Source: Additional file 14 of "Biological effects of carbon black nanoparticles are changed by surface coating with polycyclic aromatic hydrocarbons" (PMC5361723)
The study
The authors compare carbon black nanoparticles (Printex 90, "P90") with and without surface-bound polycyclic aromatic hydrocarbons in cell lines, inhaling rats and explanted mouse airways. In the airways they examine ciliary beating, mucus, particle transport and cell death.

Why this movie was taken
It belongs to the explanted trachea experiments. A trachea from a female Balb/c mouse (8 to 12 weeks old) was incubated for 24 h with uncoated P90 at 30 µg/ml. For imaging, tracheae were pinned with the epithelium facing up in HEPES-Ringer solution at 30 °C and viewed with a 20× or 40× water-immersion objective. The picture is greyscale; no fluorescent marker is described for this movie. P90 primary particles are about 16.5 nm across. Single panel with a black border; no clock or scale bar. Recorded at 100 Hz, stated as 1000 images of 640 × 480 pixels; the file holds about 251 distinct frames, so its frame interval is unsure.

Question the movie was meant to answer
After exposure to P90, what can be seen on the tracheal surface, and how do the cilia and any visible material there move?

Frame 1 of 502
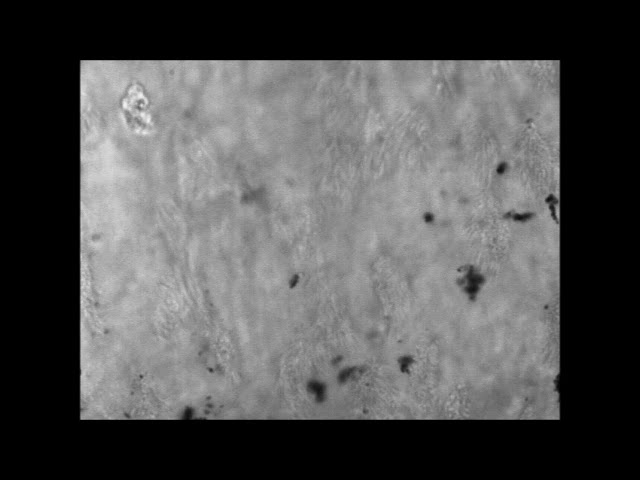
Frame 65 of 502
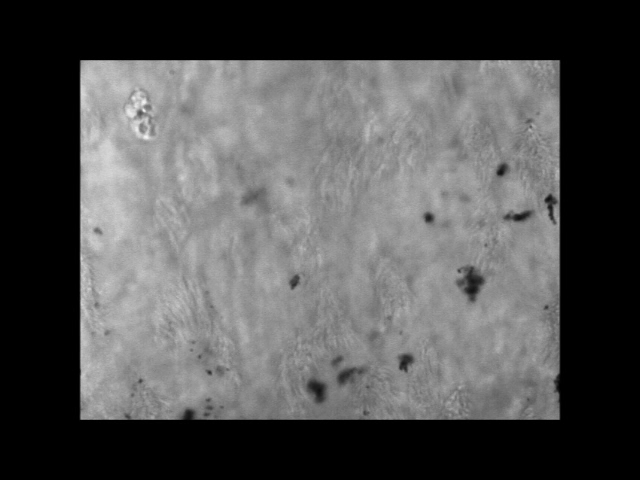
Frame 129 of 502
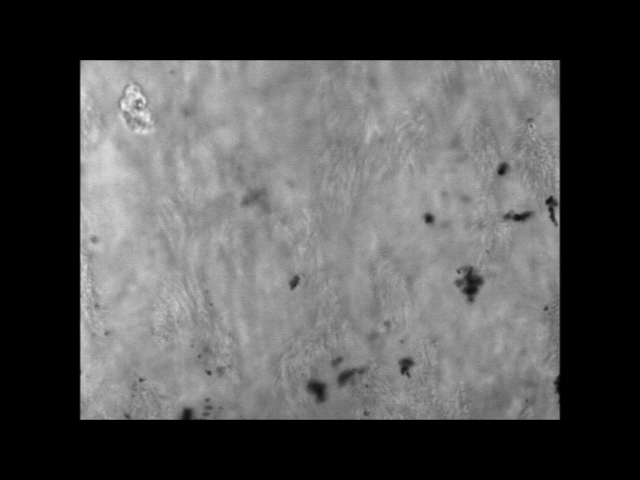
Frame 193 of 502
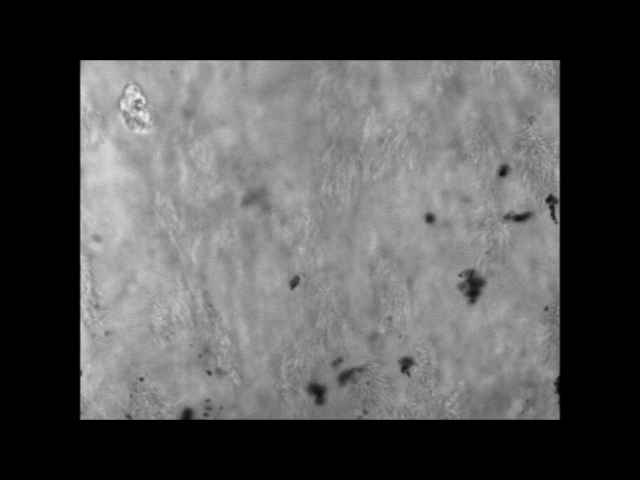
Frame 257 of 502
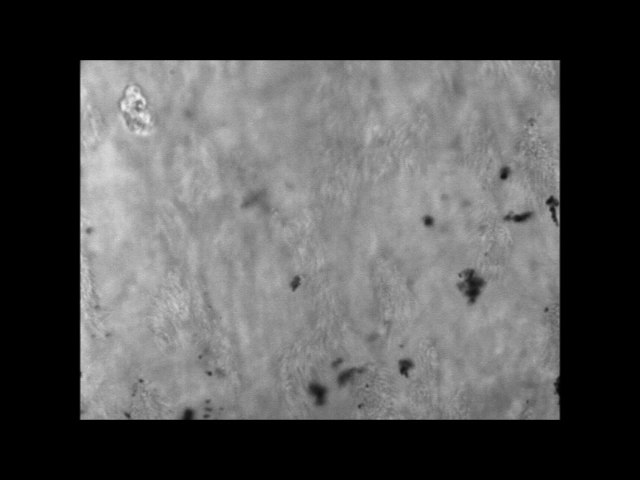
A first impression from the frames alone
Retained carbon is driven by beating cilia but not cleared: each clump or speck moves at the rhythm of its own neighbouring tuft. Seen (earlier notes): the lower agglomerate rocks at about 0.28 cycles per frame and the fine speck above it moves at about 0.44-0.45, each like its adjoining tuft, with no net escape through the movie. In the sampled close-ups the fine speck keeps returning between the same two end positions. Different local rhythms rule out shaking of the whole explant. Inference: force reaches the carbon through ciliary contact or elastic mucus, so motility can look intact while clearance of attached material fails. Mucus is not visible, and there is no unexposed control.

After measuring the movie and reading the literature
Many stuck soot clumps jiggle with nearby cilia
In one film of a mouse windpipe, 8 of 14 tracked bits of soot rock in step with the nearest patch of beating cilia while nearly staying put for about ten seconds, and one clump clearly follows two patches with different rhythms.

Not every clump follows its cilia. Of 14 carbon objects on this trachea, 8 rock with the nearest ciliated patch, 1 does so weakly and 5 do not. The four objects named by the first reader are among the 8. Tests that would settle the cause (phase lag, labelled mucin, mucus removal, unexposed tissue with inert beads) were not run or cannot be run on these movies.

For the 8, the link is local. Coherence between a clump's track and the grey level of cilia around it is high within about 45 px and at the chance level beyond 130 px. The tissue also shares two small motions, at 0.12 and weakly at 0.328 cycles per frame. These explain the still diamond's motion, but not the local rhythms.

The authors published a beat-frequency map of this very field (Additional file 20E). Matching tufts puts the file at about 50 frames per second, so it lasts about 10 s and beats above 25 Hz appear folded. Some per-frame rates are therefore not true rates.

The lower agglomerate is more than a clump rocking at 0.28. Its vertical motion holds two nearly equal lines, 0.297 and 0.445, in all five parts of the movie and in its lower half alone. They belong to two patches whose centres are 80 px apart. Its sideways motion and tilt carry only the first. This is one clear case; none of ten seeds in the other movie repeats it clearly.

Net travel is small. The picture drifts by 2.8-4.1 px depending on region, and most clumps by 3.2-4.0 px. One dot moves 0.6 µm further. But clumps that are cleared are not in view, and one fine speck was seen by eye moving about 30 px in nine frames. Automatic counting of such specks did not beat chance. Failure of clearance is thus not shown here.

What holds the carbon is open. The paper reports binding to cilia or to mucus, and its electron micrographs at 30 µg/ml show mucus strands spanning tufts (Additional file 18B). Mucus bridging is therefore a serious rival to direct contact.

The 10 µg/ml movie repeats the local coupling in 6 of 10 seeds, two of them with some distant coherence.

The source paper states attachment, and its map already colours some clumps like their tufts. Beads on isolated cilia (PMC6197291) and particles held by mucus strands (PMC9060506) are known. What remains is a measured local coupling with counts, and one clump under two rhythms: a modest addition.

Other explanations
Mucus link: about 0.4, and it may coexist with direct contact. For: after 30 µg/ml P90 the paper's scanning electron micrographs show mucus strands running between separate tufts (Additional file 18B), and dots 40-55 px (7-9 µm) off the upper tuft share its rhythm. Against: no mucus is visible in this movie. 
Oscillating fluid alone: about 0.1. For: local and coherent too. Against: free carbon should travel at about 10-15 µm/s (Fig. 2k); these moved at most about 0.6 µm in 10 s. 
Shaking of the whole explant: present at 0.12 and weakly at 0.328, and the main motion of the diamond and of two others at 0.12; it cannot give the local 0.27, 0.29, 0.44 and 0.47-0.5 lines. The 0.344 lines are close to 0.328, but are not coherent far away. 
Tracking leakage from passing cilia or the speck: about 0.05 for the lower agglomerate, whose lower half keeps both lines; not excluded for faint specks. 
Folding of fast beats: changes frequency values (0.29 may be about 35 Hz, since the map is dark red there), not the coherence.

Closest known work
Nearest: the source, PMC5361723 (opened): same field, attachment stated and frequency mapped. Left as new: track-to-tuft coherence with its null and counts, and one clump following two tufts. 
PMC6197291 (opened, abstract and introduction passages): beads on tips of isolated tracheal cilia follow the beat; single demembranated cilia, one rhythm. 
PMC9060506 (opened, passages): in cystic fibrosis pigs elastic mucus strands hold and recoil particles; same idea of motion without clearance, over centimetres and minutes. 
PMC5510807 and PMC13345036 (abstracts only): free micro-beads over nasal cilia; particle size in pig trachea.

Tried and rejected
The first speck tracker locked onto the lower agglomerate (replaced). My first statement that shared motion exists only at 0.12 was wrong: a weak 0.328 line is also shared. Automated search for free specks: many false tracks, no output, then 1 track against 0, 1, 1 in shuffled frames, so transport is not countable. The first ten-seed count in the other movie was too generous because it did not require a clear line. Phase lags were not measured.

